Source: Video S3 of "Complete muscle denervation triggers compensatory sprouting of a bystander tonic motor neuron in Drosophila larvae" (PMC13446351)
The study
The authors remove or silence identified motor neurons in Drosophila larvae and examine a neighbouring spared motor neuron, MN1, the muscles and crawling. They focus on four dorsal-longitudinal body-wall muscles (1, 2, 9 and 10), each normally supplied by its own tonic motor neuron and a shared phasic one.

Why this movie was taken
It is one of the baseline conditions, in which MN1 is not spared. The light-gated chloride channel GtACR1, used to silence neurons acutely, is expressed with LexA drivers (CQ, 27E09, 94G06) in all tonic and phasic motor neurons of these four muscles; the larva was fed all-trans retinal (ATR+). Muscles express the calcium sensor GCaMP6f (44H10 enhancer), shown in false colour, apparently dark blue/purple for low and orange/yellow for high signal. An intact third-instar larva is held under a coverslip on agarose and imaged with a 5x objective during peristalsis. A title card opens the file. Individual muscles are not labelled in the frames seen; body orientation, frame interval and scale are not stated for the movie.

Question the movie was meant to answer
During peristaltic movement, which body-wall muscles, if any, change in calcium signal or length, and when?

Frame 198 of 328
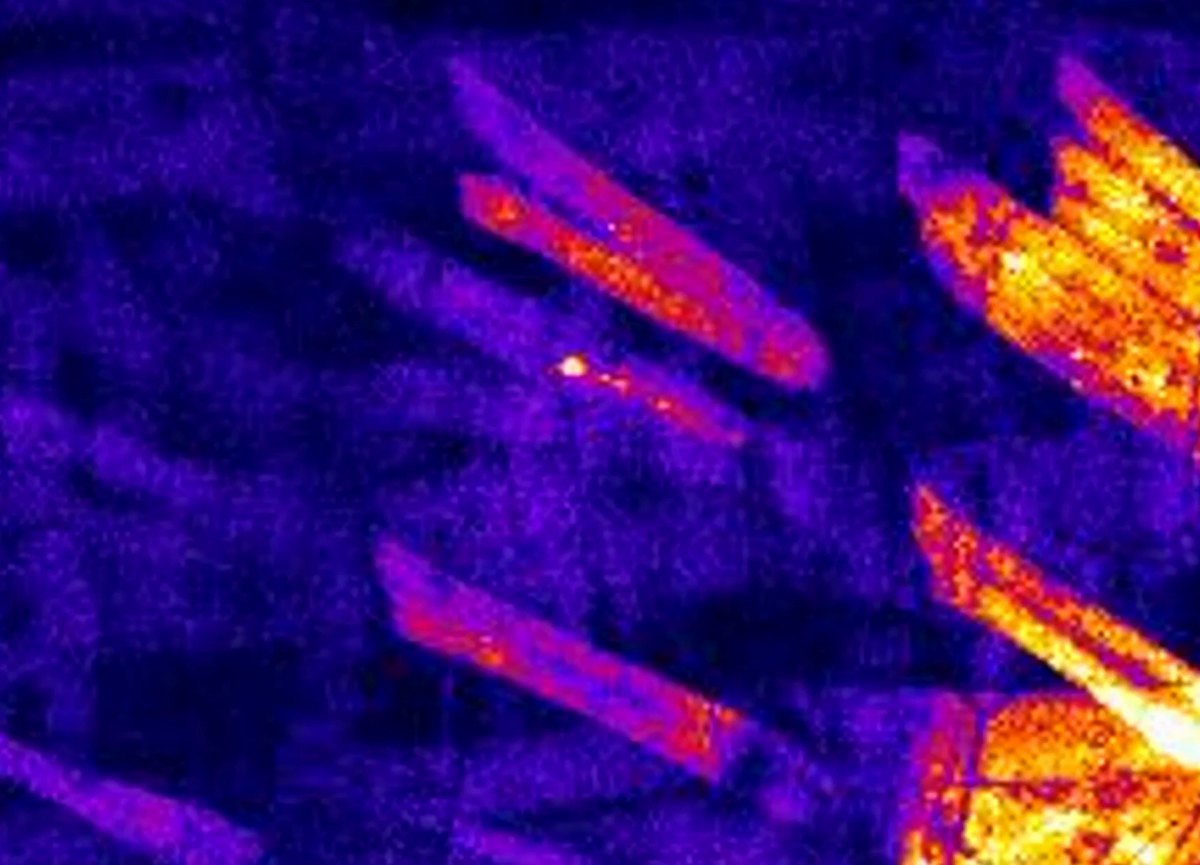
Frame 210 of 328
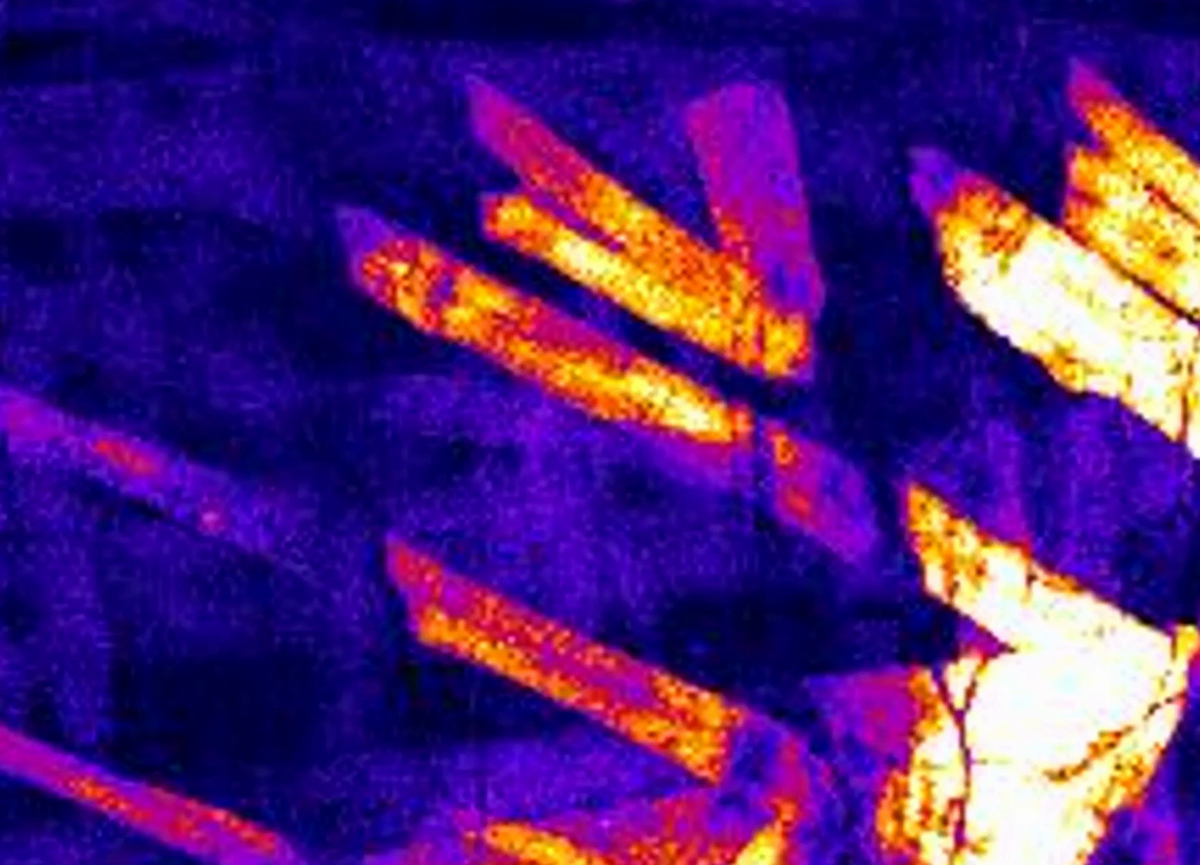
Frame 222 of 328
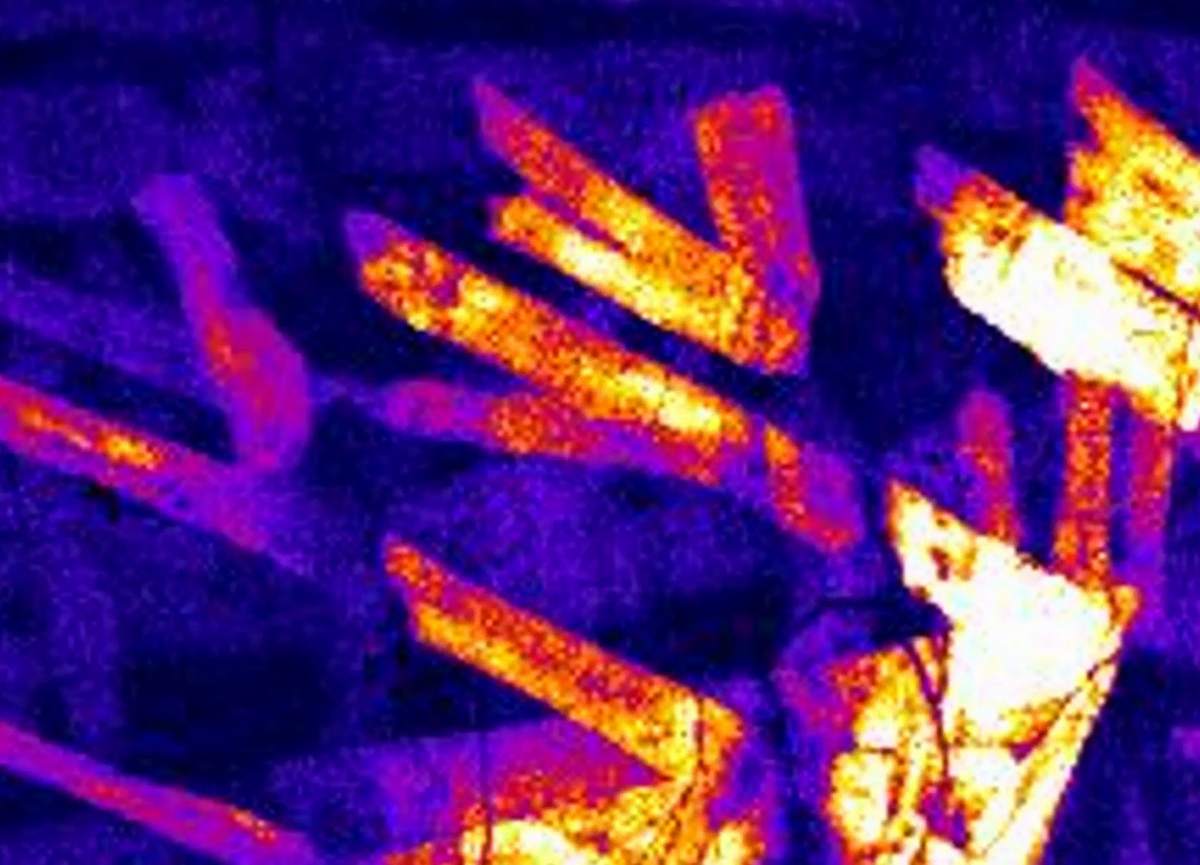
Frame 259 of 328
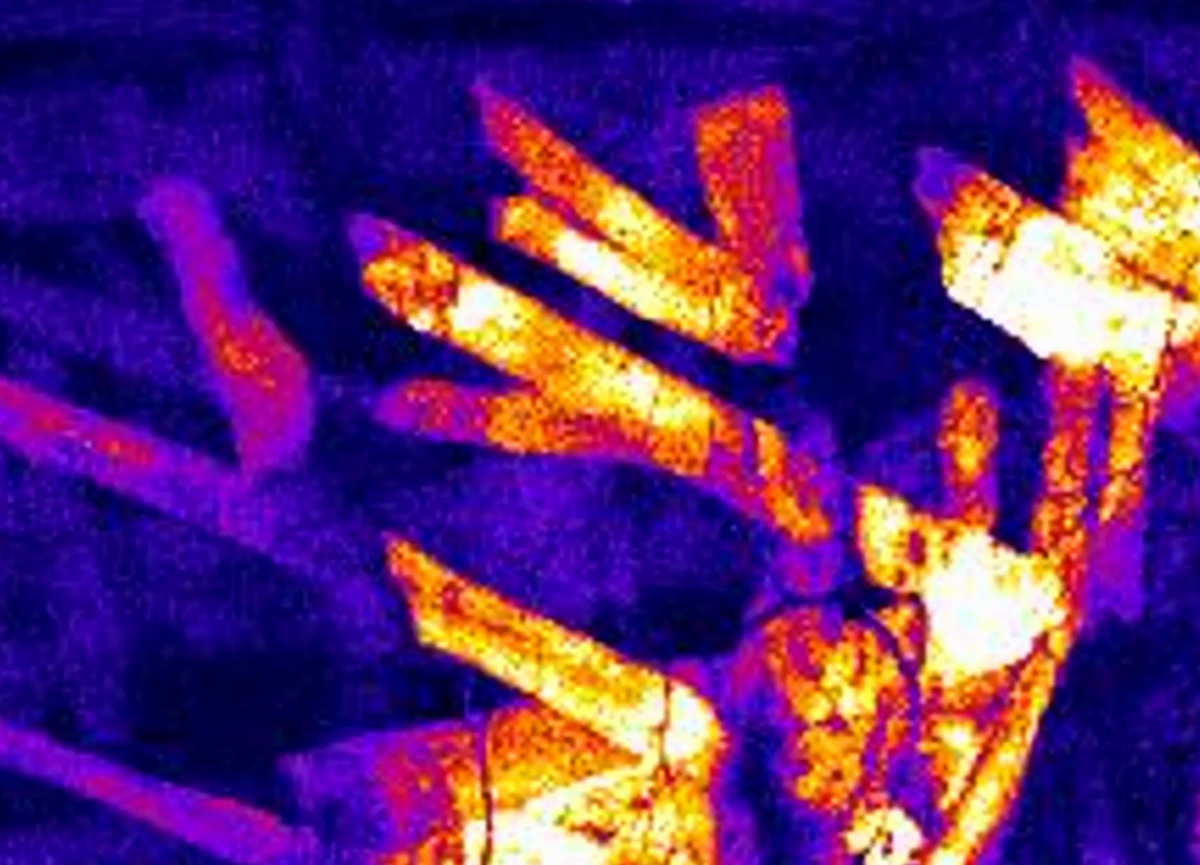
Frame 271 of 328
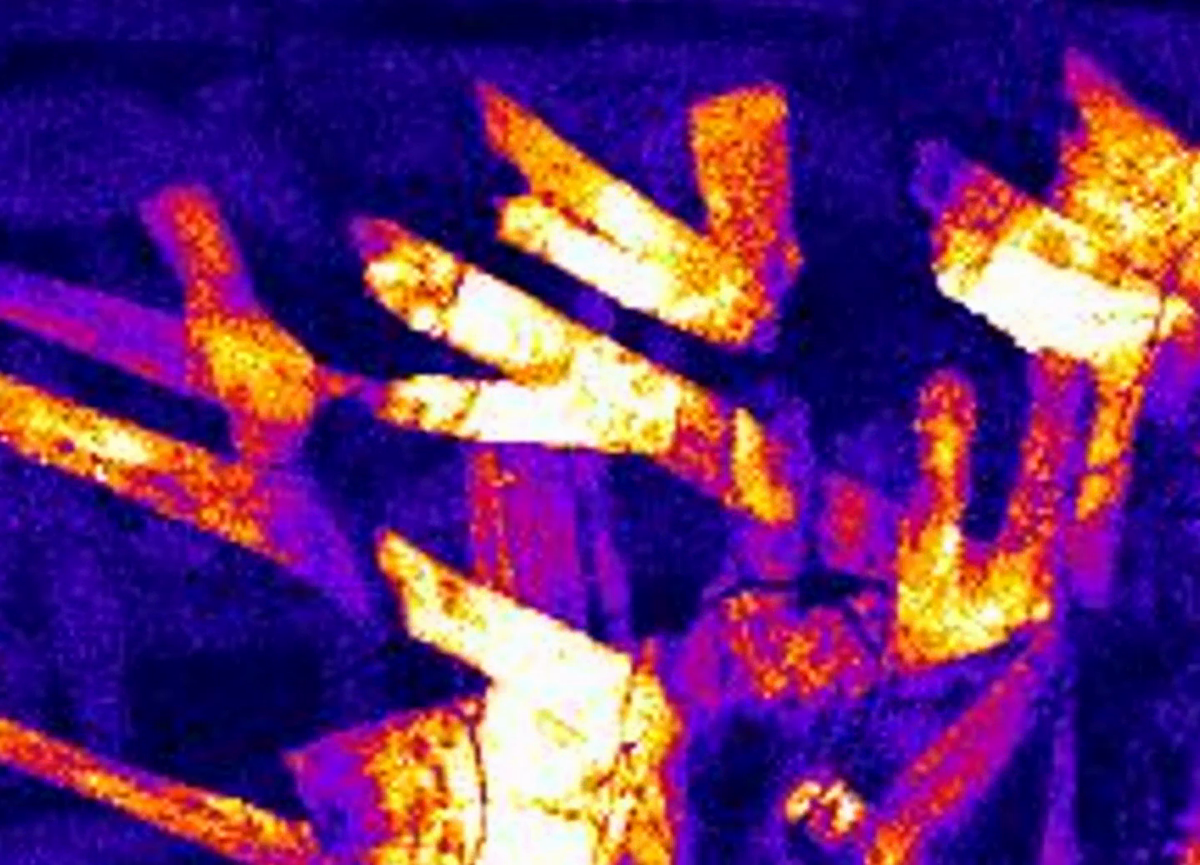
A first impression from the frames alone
Three segments switch on almost together but switch off one after another. The frames show oblique fibres of all three segments leaving rest within roughly ten frames (about 194-203), although to different levels. Their decline is much more spread out: entry-side group about 259-291, middle about 291-313, leading mostly after 313. Each segment further along therefore stays active longer. In a simple travelling burst, onset and offset should be delayed by similar amounts from segment to segment. Here the direction of travel is carried mainly by the peak and the termination. Inference: early weak drive is broadly shared, while local contraction or inhibition ends each burst. Loss of dorsal-longitudinal force, or restraint under the coverslip, could lengthen the overlap between segments.

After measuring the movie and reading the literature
Early faint glow shared; strong activation reaches front later
In one slow crawling wave of a fly larva with silenced back-muscle neurons, slanted muscles of three segments brightened faintly within a few images of each other, but strong activation reached the front segment much later, so "on together, off in turn" is true only of the faint early signal in this one wave.

What could not be tested comes first. There is one wave from one larva, no raw unsaturated trace, no frame interval, no measured segment contraction and no recording of neural drive. The reader's mechanism, shared drive with local inhibition or contraction ending each burst, is therefore untested.

The faint shared start is real: 7 of 8 oblique regions leave baseline at 194-198, the upper leading oblique at 210, and an entry-edge fibre earlier, by 182-190. Each image is held four file frames, so this is simultaneity within a few images.

Whether segments 'switch on together but off in turn' depends on the level chosen. At 10-40% of peak, entry-to-leading onset lag is 8-14 frames and offset lag 33-38, as the reader said. At 50-80% onset lag is about 80 and offset about 38. The crossover at exactly 50% is marginal in fibres, because the early stage of both leading fibres reaches about 48% of peak; whole-segment averages reverse from 30% (73 against 44 at half maximum). Entry-to-middle lags favour the reader up to 50% (17 against 24 frames in whole segments, under two images) and reverse above that. Entry pixels saturate.

Across other movies, none of four measured waves has tighter onset than offset at half maximum. At 20% the main movie alone does, against three readable others including the retinal-free control. That absence in the control favours something particular to this wave, but with one wave per movie it cannot be assigned to silencing.

The traces suggest a two-stage event: a step, a graded plateau, then renewed activation as the entry segment falls. Both leading fibres recede and rise again, but only 1 of 4 middle and 0 of 2 entry fibres surge abruptly. A low hold, dip and surge also appears in 2 of 3 oblique regions in the ablation movie, so it is not unique to silencing. I favour a slow or stalled wave with weak activity ahead of its front; this is inference.

The paper uses the movie only for absent dorsal activity, reports longer waves in this genotype, and shows the overlap in Figure 4A stills without traces. Halted and resumed waves after motor neuron silencing are known (PMC3247229), and overlapping segment contraction is normal (PMC3616270). What is left is a single example of graded, partly receding activation before the wave arrives, of modest interest until repeated.

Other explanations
1) Threshold and saturation dependence (contributes, near certain): the sign of the entry-to-leading asymmetry changes with threshold. It cannot create the shared foot, since quiet tissue stays flat.
2) The reader's split, shared weak onset drive and local termination (about 20%): for, all low-threshold lags, entry-to-middle lags up to 50%, and absence of this asymmetry in the 3 other movies readable at 20% including the retinal-free control; against, reversal at high threshold, upper leading oblique at 210, no repeat at half maximum. Drive and inhibition were not recorded.
3) Two events, a multi-segment co-contraction then a wave (about 15%): for, two-stage shape and correlated frame-to-frame changes between entry and middle (r 0.27-0.74); against, leading upper fibre hardly follows entry (0.03-0.10) and shared changes may be focus or movement.
4) Sensor decay or coverslip restraint alone (about 5%): not testable here.

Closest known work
NEAREST: PMC3247229 (opened by keyword): brief silencing of motor neurons halts the larval wave, which resumes at the halted segment (85.2% of 27 stimulations). Same: interrupted wave that continues. Differs: all motor neurons, timed pulses, contraction readout. Left as new: one example of muscle calcium held at graded low levels over three segments, with the leading edge receding before a second rise.
PMC6994239 (opened by keyword): 44H10 muscle GCaMP6f onset timing in crawling; intact circuits, timing within a segment.
PMC3616270 (opened by keyword): each segment contracts about 0.415 of wave duration, so overlap is normal.
PMC10409504 (opened by keyword): transverse muscles co-contract in all segments between waves; other muscles and phase.
PMC8134441 (opened by keyword): Canon neurons time sequential relaxation, backward waves only.
PMC4637366 (opened by keyword): plots onset, peak and offset phases of fictive waves; values not compared here.
PMC6805931 (opened by keyword): GABAergic neurons and crawling speed; no lag comparison found.
PMC4559423: search result only.

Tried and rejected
Splice and repeat check: held frames only, no jump specific to the finding. Global brightness change: rejected, quiet dorsal patch flat. Region movement as the cause of the reversal: unlikely, whole-segment boxes agree. Single-threshold reading: rejected after a sweep; the 5% leading onset at 163 is baseline noise. Fibre homology in the control was abandoned because neighbouring muscles cross the regions. Not possible here: raw unsaturated traces, many waves, matched restraint across genotypes, segment length.

